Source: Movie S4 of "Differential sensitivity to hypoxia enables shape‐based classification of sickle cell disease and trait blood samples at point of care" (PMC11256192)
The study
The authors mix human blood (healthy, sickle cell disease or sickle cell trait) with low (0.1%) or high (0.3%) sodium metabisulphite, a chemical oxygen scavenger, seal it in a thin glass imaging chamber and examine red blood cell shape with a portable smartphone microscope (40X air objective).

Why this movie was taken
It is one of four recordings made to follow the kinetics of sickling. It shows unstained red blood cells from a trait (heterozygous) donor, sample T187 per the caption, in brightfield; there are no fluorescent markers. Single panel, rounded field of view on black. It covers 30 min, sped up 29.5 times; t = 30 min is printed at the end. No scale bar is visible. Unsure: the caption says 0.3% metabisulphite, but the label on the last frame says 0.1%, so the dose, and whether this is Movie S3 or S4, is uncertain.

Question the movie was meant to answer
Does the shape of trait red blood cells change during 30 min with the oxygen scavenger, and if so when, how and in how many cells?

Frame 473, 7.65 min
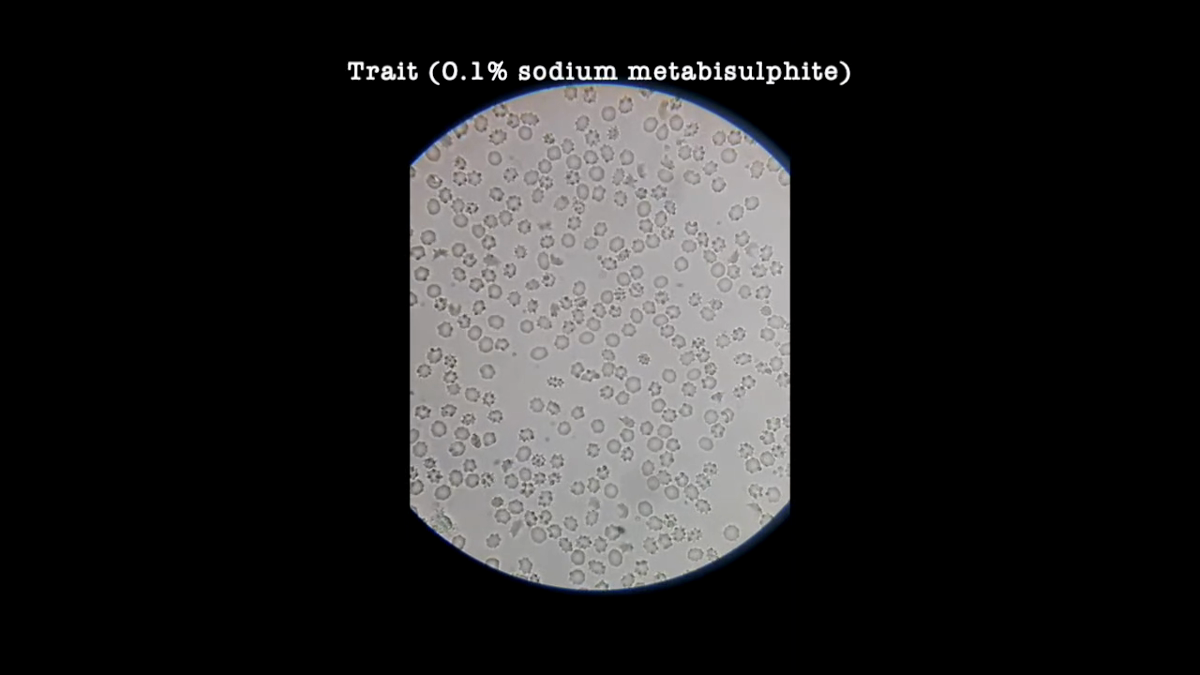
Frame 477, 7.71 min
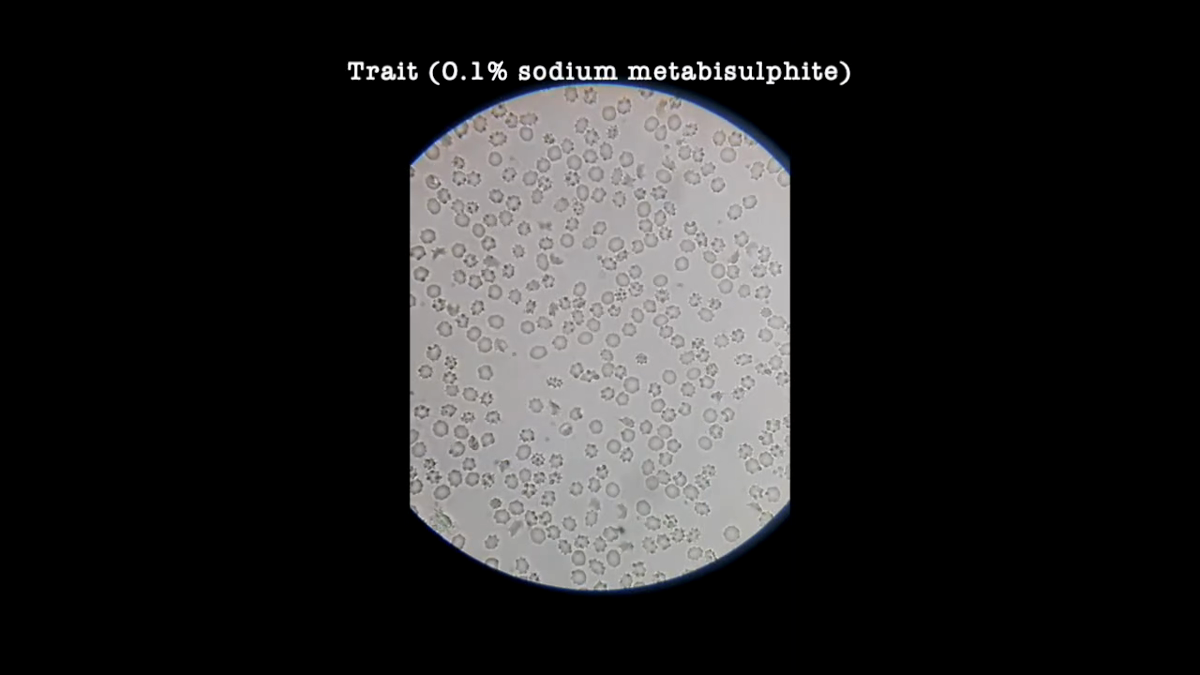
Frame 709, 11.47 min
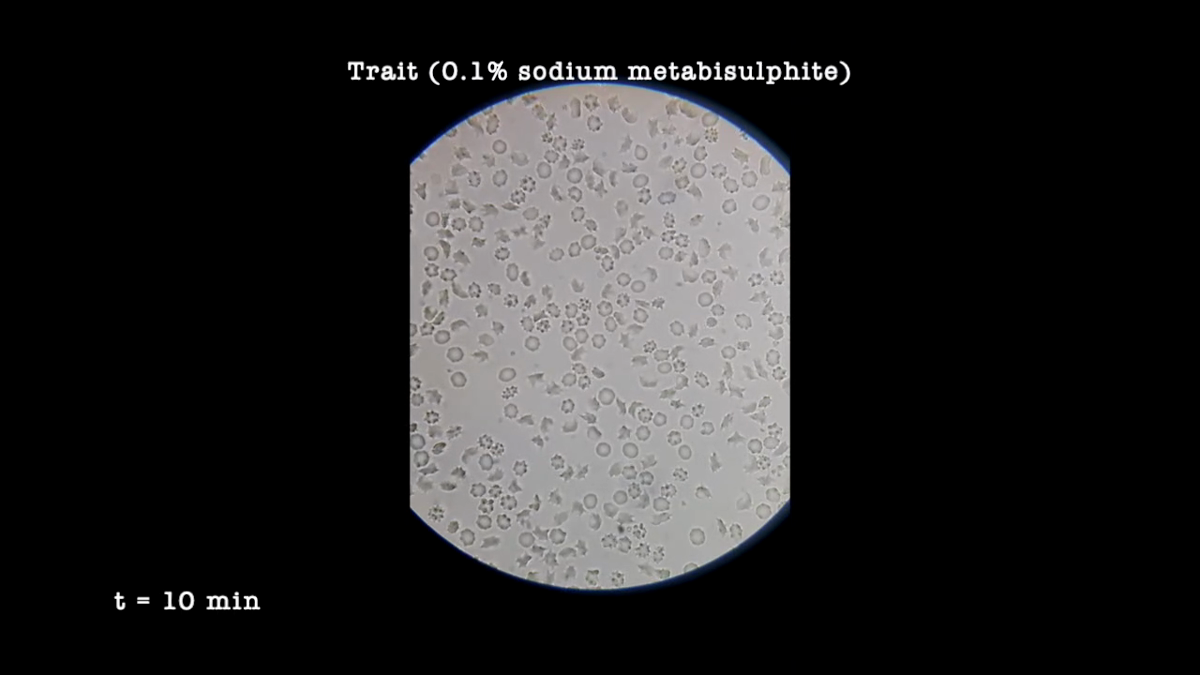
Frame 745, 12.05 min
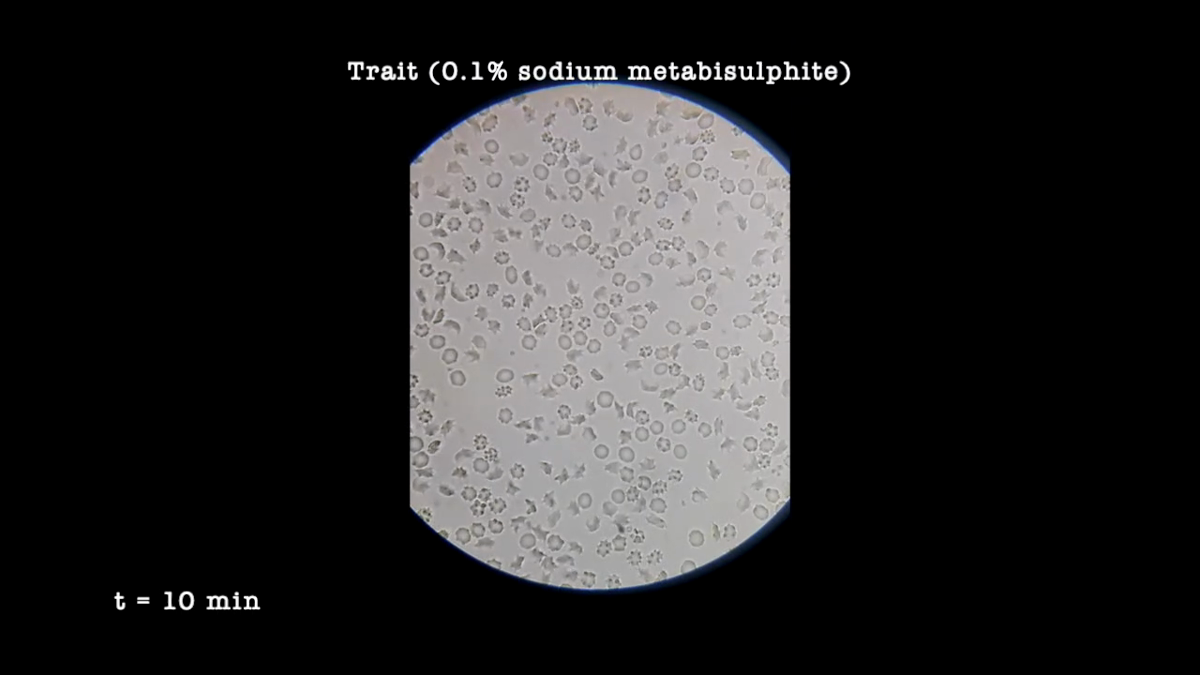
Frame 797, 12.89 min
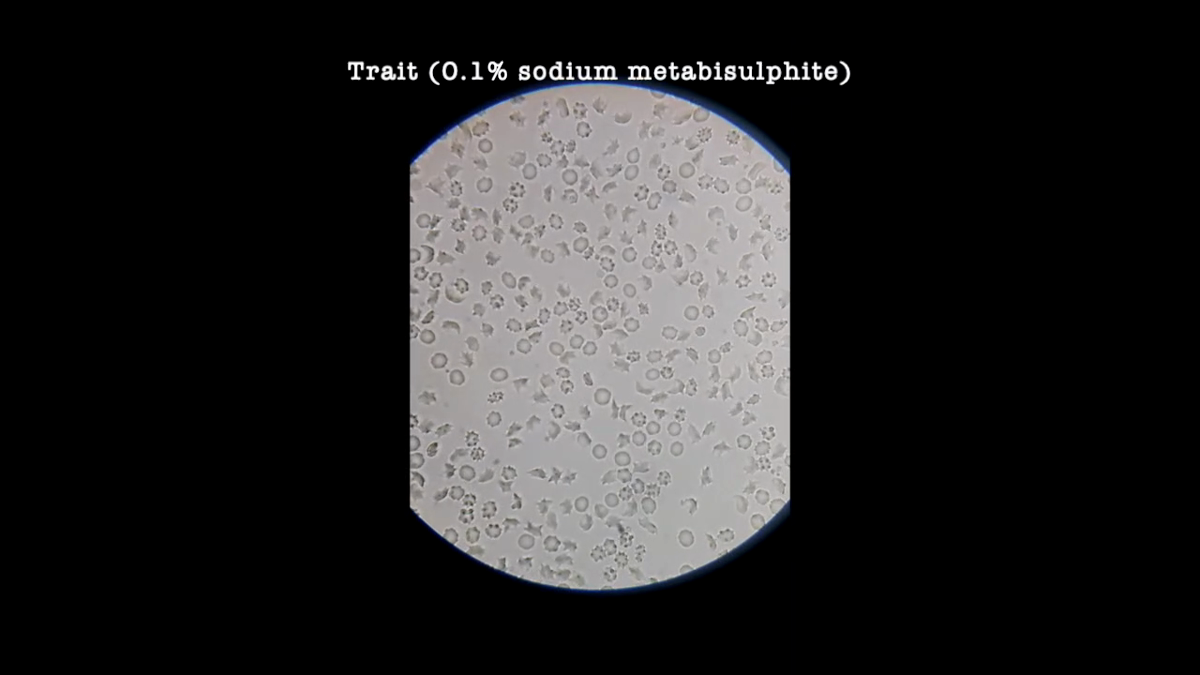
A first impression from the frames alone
Starting shape and delay may predict the sickled form: discs tend to become crescents, echinocytes jagged cells. Seen: several smooth or oval discs become crescents or boat shapes (about 6.3, 13.2, 15.5, 19.1 and 20.9 min), while studded echinocytes often become flat, angular and jagged (about 6.3, 12.0, 12.4 and 13.2 min). There are exceptions: the first disc to sickle became many-pointed, and a scalloped disc became a crescent. Known: fibre domain number and deoxygenation rate influence sickled shape. Inference: the existing membrane shape may steer fibres, or late cells may nucleate fewer domains. The sample is small and hand-picked.

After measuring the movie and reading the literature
Late trait cells become crescents; start shape uncertain
Among 101 trait red cells followed one by one as they lost oxygen, those that changed late more often became crescents and those that changed early more often became jagged, while an added influence of a studded starting shape is suggestive but not secure.

Sickle trait red cells losing oxygen take different forms: some fold into crescents, others into jagged cells. The first reader suspected that starting shape and waiting time forecast the outcome. I tested this on every trackable conversion, 101 cells, scoring before and after on separately shuffled sheets.

What weakens it comes first. When I removed internal texture and rescored silhouettes alone, the starting-shape effect fell from an odds ratio of 6.9 (p=0.001) to 3.4 (p=0.055). Two automated shape measures show no difference between smooth and studded starters. The delay effect is a contrast between early and late cells; it is absent inside the early group (59 cells) and not significant inside the late group (22 cells), and the two straddle a brightness step at frame 801. Disease blood in Movie S1 shows no delay effect. The scorer knew the hypothesis.

What stands: crescents arose later than jagged cells in both scorings (medians 11.2 against 9.0 min, p=0.0002; silhouettes p=5e-6), and within starting classes. The axis ratio, measured automatically, changes with onset in the same sense (rho -0.44). Forms are nearly settled soon after conversion, so jagged is not just young crescent. Studded cells became jagged in 29 of 44 cases against 9 of 30 smooth by greyscale, 19 of 44 against 9 of 30 by silhouette; the bias is present before the brightness step (greyscale odds ratio 8, p=0.039) and borderline in S1 (p=0.0498, only 12 studded cells). Exceptions are common.

Cause is untested. Brightfield does not show fibre domains and cell density was not measured. The delay half fits established nucleation physics: slow cells start few domains. Published modelling of disease cells already orders delays granular, elongated, classic sickle (PMC5367819). The starting-shape half could be membrane steering, but leftover spicules, or denser cells that happen to be studded, explain it at least as well.

The source paper does not report either link in the text, Figs 2-4 and supplement text examined. It explains forms by HbS content and deoxygenation rate per sample and treats crenated cells as artefacts. Movie S3, with the same 0.1% label, shows almost no sickling to its end, so this movie is very probably the 0.3% recording.

Verdict: a known delay-shape relation seen in one trait sample, plus an unproved influence of starting shape (20%). It needs a naive second scorer, constant exposure, density measurement and polarised light. Older literature was largely out of reach.

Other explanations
(a) Spicules are only a marker of denser or older cells that nucleate more domains. For: studded cells are smaller (156 vs 172 px) and convert slightly earlier (frame 595 vs 651). Against: pre-conversion area does not separate outcomes within classes (p 0.86-0.95). Density could not be measured. About 35%.
(b) Leftover spicules or texture read as jagged, or scorer bias. For: effect falls from OR 6.9 to 3.4 when texture is removed, and automated measures show none. Against: present in early cells at constant exposure (OR 8, p=0.039). About 40% for the start-shape half.
(c) Exposure or focus change at frame 801 makes late cells look smoother. For: no onset effect within either side. Against: silhouettes without texture keep the onset effect (p=5e-6), though a threshold change is not excluded; same-cell axis ratio goes only from 0.566 to 0.542 later (n=63, rho 0.88). About 20% for the delay half.
(d) Position in the field: outcome does not differ significantly in x, y or edge distance (p=0.85, 0.059, 0.93), nor do start classes; axis ratio does vary with x. About 5-10%.
(e) Jagged is an early stage of crescent: unlikely, under 10%; form is nearly fixed soon after conversion, with a slight later elongation (p=6e-5).

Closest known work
PMC5367819 (opened) is nearest: a disease-blood model using mean delays of 8.7, 19.8 and 23.6 s for granular, elongated and classic sickle cells, citing experiments; it also says gradual deoxygenation gives elongated and crescent cells. Same: longer delay with crescent form. Differs: disease blood, seconds, forms grouped; the passages read do not mention starting echinocytes. Left as new: the same ordering within one trait sample, and a tentative added effect of starting shape.
PMC11256192 (source, opened): sample-level rate and final form only.
PMC7982466 (opened): passage found not relevant.
PMC13081915, PMC11008125 (openings only, not opened): shape classification and sickling kinetics.
'Understanding the shape of sickled red cells' (from memory) was not found; a guessed id was not in the collection. Unread, so it may already cover the delay half.

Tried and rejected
First segmentation left studded cells open; closing added. Area-drop detection also caught edge losses and already sickled cells; filters and an invalid class added. Automated tip count tried as objective jaggedness: weak validation, no start-shape effect. Solidity and circularity vs pre-conversion texture: none (p=0.68, 0.62); axis ratio vs texture rho 0.28, p=0.005, unlike the scored classes. Solidity and circularity fall with onset (rho -0.22, -0.28). Start-shape split by early/late onset alone: p=0.11 and 0.07. Axis ratio in a later window vs onset: rho -0.24, p=0.054. Pre-conversion size and field position rejected as main causes. S1 axis ratio vs texture rho 0.22, p=0.02, vs onset none.

